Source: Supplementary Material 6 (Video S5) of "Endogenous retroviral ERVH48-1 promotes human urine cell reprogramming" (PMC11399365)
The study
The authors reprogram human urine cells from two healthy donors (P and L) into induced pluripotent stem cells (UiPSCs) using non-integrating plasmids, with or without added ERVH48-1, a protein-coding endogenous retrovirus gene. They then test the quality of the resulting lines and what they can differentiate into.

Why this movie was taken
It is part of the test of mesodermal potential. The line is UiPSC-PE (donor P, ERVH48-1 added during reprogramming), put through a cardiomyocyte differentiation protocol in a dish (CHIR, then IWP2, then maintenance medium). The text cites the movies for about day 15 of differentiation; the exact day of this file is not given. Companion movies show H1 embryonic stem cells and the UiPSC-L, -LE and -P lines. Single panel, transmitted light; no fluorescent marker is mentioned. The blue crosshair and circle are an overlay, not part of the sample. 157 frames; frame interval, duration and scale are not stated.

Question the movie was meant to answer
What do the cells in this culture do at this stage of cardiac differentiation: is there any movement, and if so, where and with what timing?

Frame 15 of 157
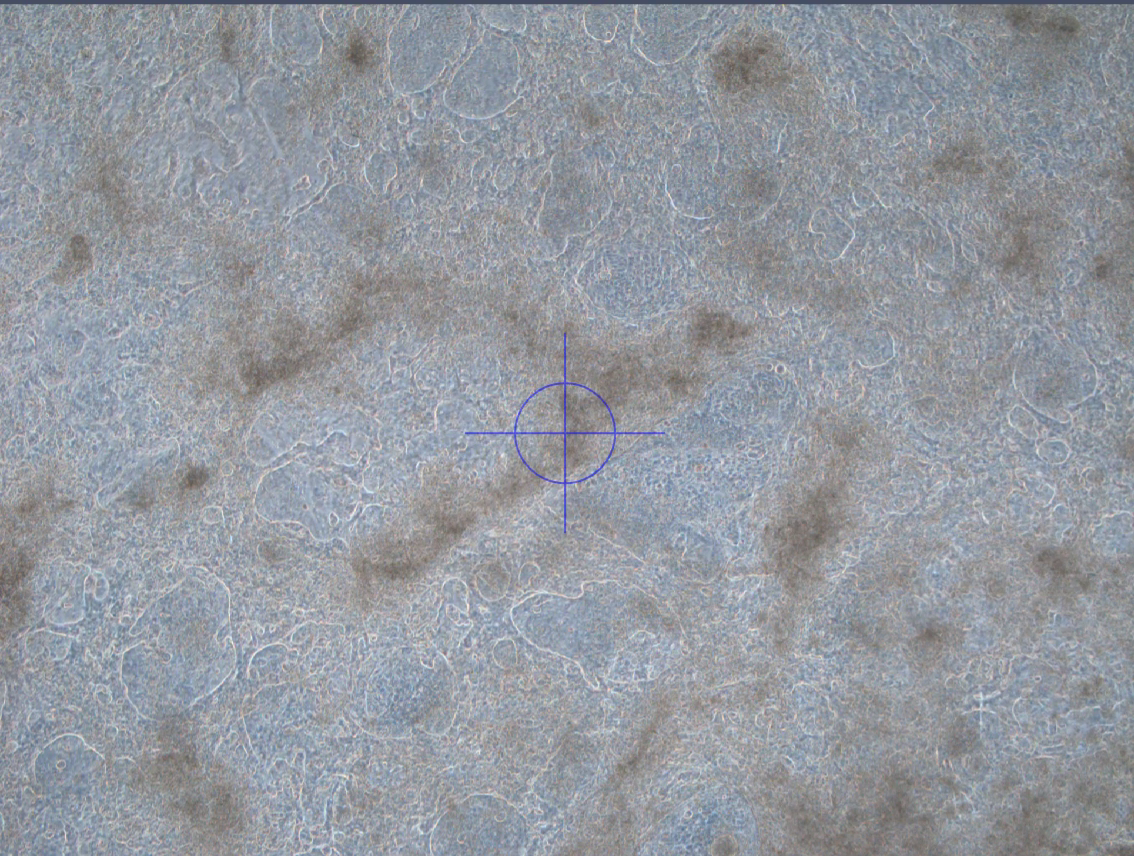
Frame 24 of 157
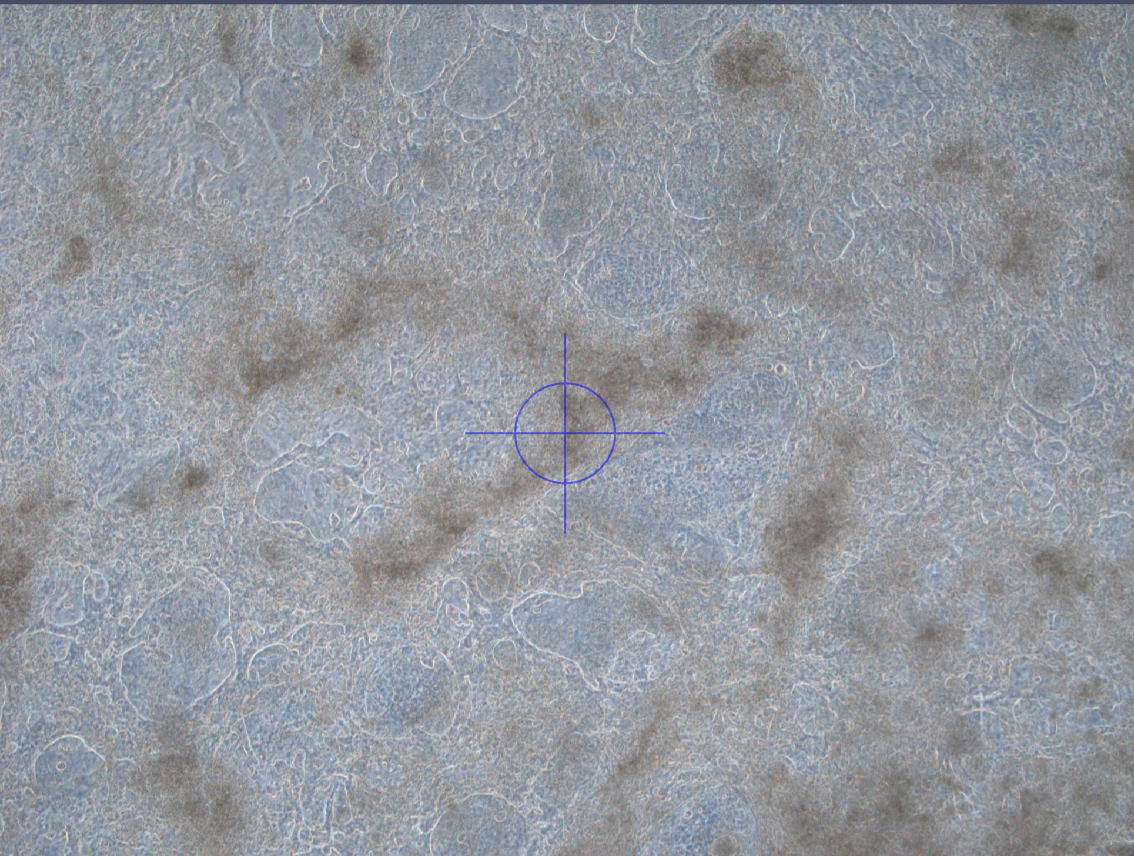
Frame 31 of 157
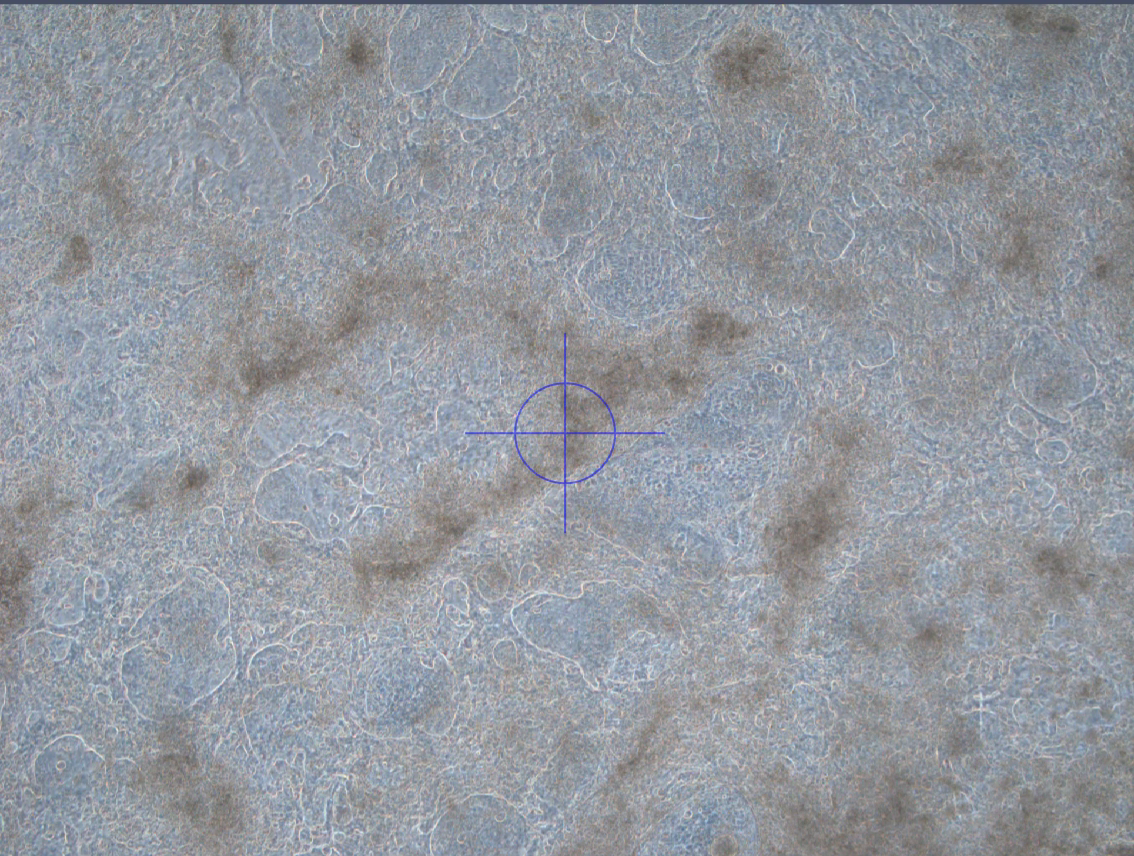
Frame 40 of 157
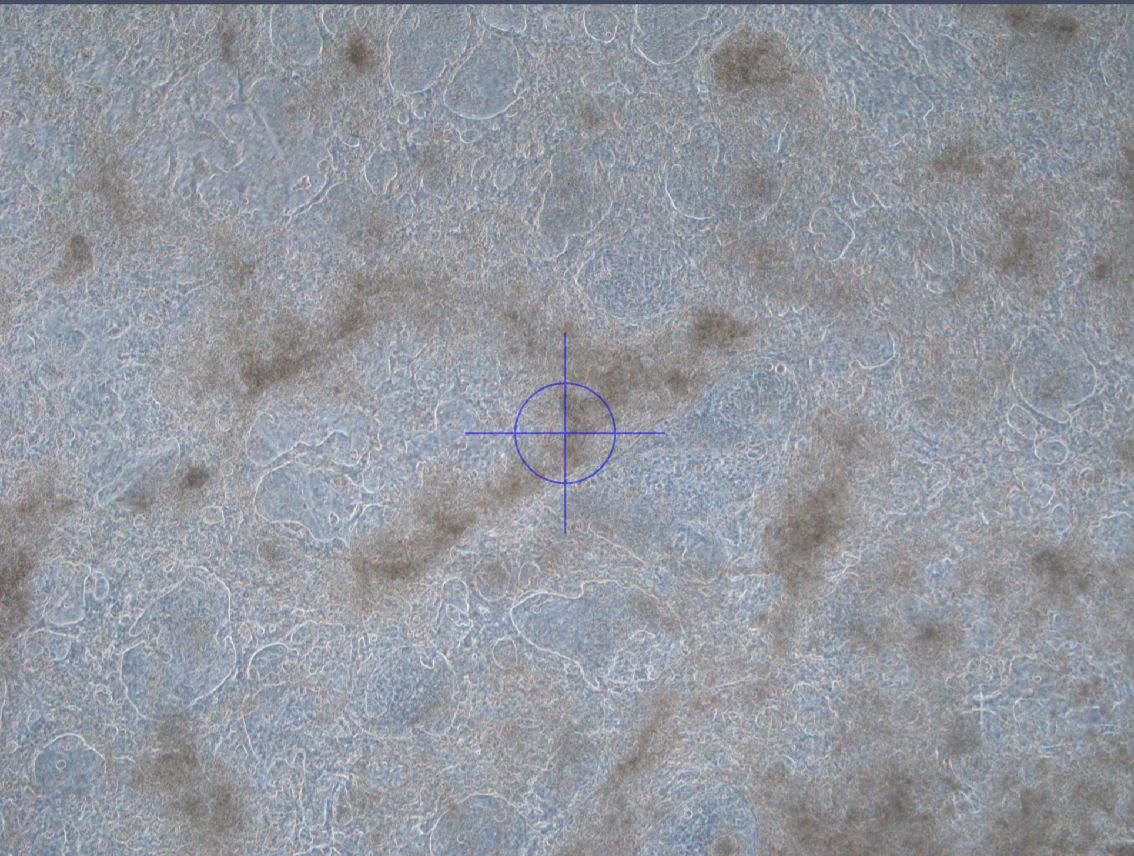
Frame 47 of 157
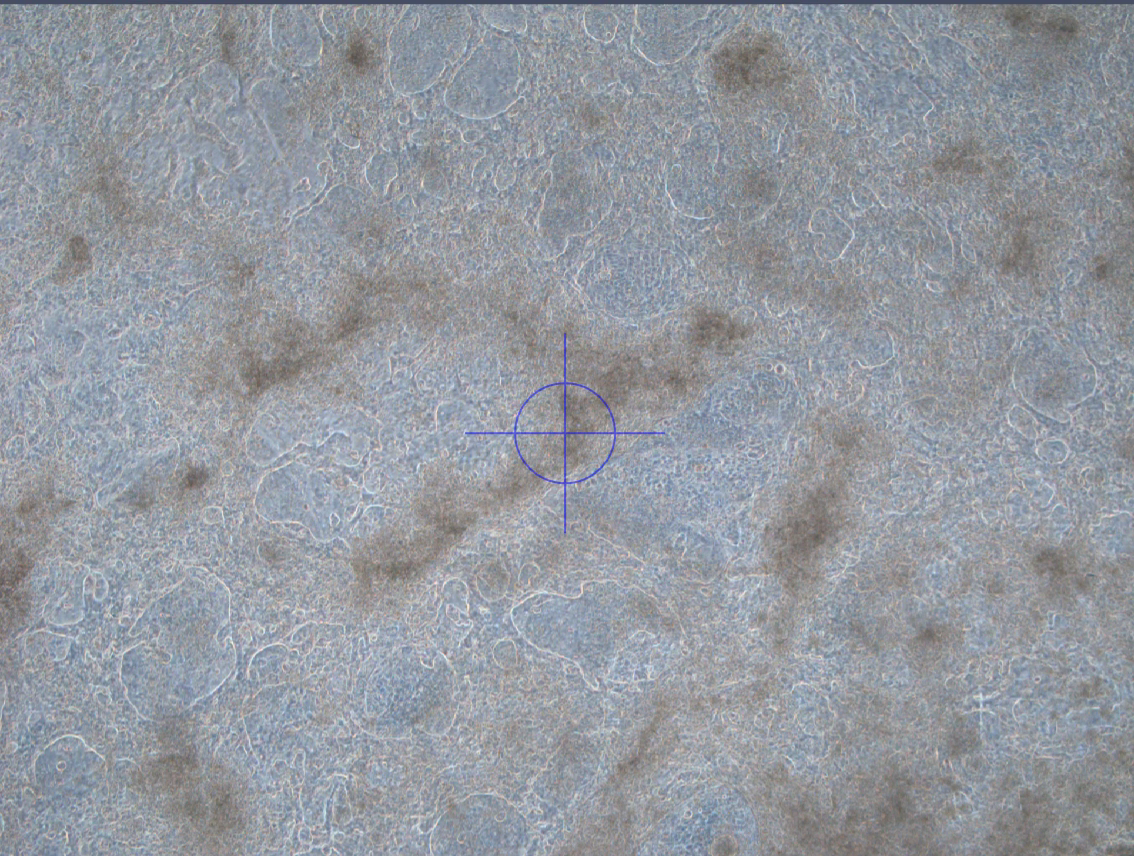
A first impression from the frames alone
Two regions of one confluent sheet beat at different rates without mutual capture. The notes' motion measurements give seven onsets on the cord side about 23.3 frames apart and nine beyond the ridge about 17.4 apart, often in opposite phase (for example frames 47-52). In a well-coupled cardiac sheet the faster pacemaker normally drives the rest, so two lasting rates imply a conduction gap. The companion fields reportedly each beat essentially at one rate. A strip of non-muscle cells or poor gap-junction coupling is the probable cause. One field cannot link the split to the line or to ERVH48-1.

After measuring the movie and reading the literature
One heart-cell sheet beats at two separate rates
In one filmed field of a continuous-looking sheet of lab-grown human heart cells, the left side beats about three times for every four beats of the right side, as if two pacemakers were at work and neither took over the other.

This culture is beating, but not as one. Two tests that would settle why, electrical mapping with pacing and staining of the border, cannot be run on a silent transmitted-light movie, so what follows is about motion.

In this one field, the left side contracts about every 23 frames and the right about every 17. Seven left onsets average 23.3 frames apart and nine right onsets 17.3, so the first reader's numbers are right. Far from the border the division is complete: 240 of 240 left blocks follow the slow rate, 192 of 192 right blocks the fast one. In between it is less tidy. Only 17 of 24 rows have a single crossing, and the border shifts at the bottom of the field between halves of the movie. It bulges round the right tip of the cord, and otherwise follows no obvious ridge. 'Opposite phase' is a passing state: the relative phase slides.

Could one pacemaker explain both rates? The ratio is near 4:3, so I tested for conduction block. None of six slow intervals is a pause, the slow side speeds up from 24.4 to 22.6 frames while the fast side stays at 17.4, and the pair passes through 4:3 without locking. Each side also deforms locally at its own rate. Two rhythm sources without capture is the reasonable inference.

Isolation is not complete in the motion, however. A small fast component enters the left, 8% of variance near the border and about 3% further away, fading with distance. Elastic pulling predicts this, but I could not separate it from weak electrical influence. Slow intervals show no dependence on fast phase, with only six intervals.

The cause is open. About half of PE cells were TNNT2-positive, with a wide error (Fig. 5d, by eye), which allows a non-muscle strip, but no quiet strip is visible, and fibroblasts can also couple muscle cells. Poor gap junctions would do as well.

The same analysis finds one rate in 4 of 4 companion fields, including LE, also made with ERVH48-1. That validates the method; with one field per line it says nothing about the line.

The paper reports only spontaneous contractions. Incomplete synchrony is known, nearest in rat clusters and unsynchronized human cells. My search covered only openly licensed papers. This is a clear example of a familiar thing. A single beating rate quoted for this field would average two rhythms.

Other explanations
1. One fast source with 4:3 conduction block into the left (about 0.04). Against: 6 of 6 slow intervals lie between 20.8 and 26.4 frames, none with a dropped-beat pause; the slow period drifts while the fast is constant.

2. Weak coupling with modulation or partial entrainment (about 0.15 as an addition to the best explanation). For: late ratio near 4:3; small fast component in the left. Against: passes through 4:3 without locking, no phase dependence in 6 intervals. The movie holds only about two 4:3 cycles.

3. One side entirely dragged by the other (below 0.03). Passive tissue would move at the driver's rate. The small fast component in the left probably is passive drag.

4. Two overlapping layers (about 0.05). Territories lie side by side; a local fold in the middle band remains possible.

5. Drift, stage or codec artefact (below 0.01): one rate in 4 of 4 companions by the same pipeline.

6. An effect of the line or ERVH48-1: not testable with one field per line. LE, also made with ERVH48-1, has one rate in its one field.

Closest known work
Nearest: PMC13405318 (opened in passages). Label-free video of neonatal rat cardiomyocyte clusters, 'not uniformly globally synchronized', with local subgroups, one 'largely decoupled'. Same kind of finding by a similar method. Differs: rat clusters; the quoted sample has nearly uniform periods with timing offsets, not two clearly different rates. What is left as new: one instance (1 field) of two lasting rates with a border in a continuous-looking human sheet.

PMC13271624 (opened in passages): untreated hiPSC-cardiomyocytes stay unsynchronized; Cx43-enriched vesicles synchronize them. Makes poor gap-junction coupling plausible; no two-territory map.

PMC3123623 (opened in passages): two cardiomyocytes keep independent rhythms until a fibroblast bridges them, and such pairs sometimes lose synchrony. Single-cell scale; shows non-muscle cells can couple muscle, which counts against assuming that a non-muscle strip insulates.

PMC4498815 (opened in passages): patch grafts separated from rat heart by scar beat uncoupled at a slower rate. Same principle, in a heart.

PMC8920264 (opened in passages): pacemaker site moves within a 2D stem-cell cardiomyocyte culture; differs, one activation system.

PMC7511828 (opened in passages): one electrical origin but contraction starts at multiple sites; a caution for motion-only data.

PMC4452796 and PMC5339708 (opened in passages): nothing on lasting two-rate domains in the passages read. PMC9750028 (title and opening only): model of coupling and pacemaker synchronization.

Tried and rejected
Dropped-beat (4:3) block: rejected by regular slow beats and phase drift. Whole-side passive dragging: rejected by rate-specific strain. Drift or codec: rejected by companions. A third oscillator at lower right, suggested by odd blocks in a check: traces show the fast rhythm with drift, no claim. A strain-free gap: not seen.

My own earlier claim that no cross-influence is detectable is withdrawn. It compared the fast period with 18.7 frames, which a 157-frame record cannot resolve from 17.35. A finer scan finds a small fast component in the left, it is not made by median subtraction, and injected fast motion at 5-30% of amplitude raises the same measure from 0.030 to 0.039-0.132. Interval-versus-phase test: no dependence, but low power. A check printed no numbers; only its picture was used.

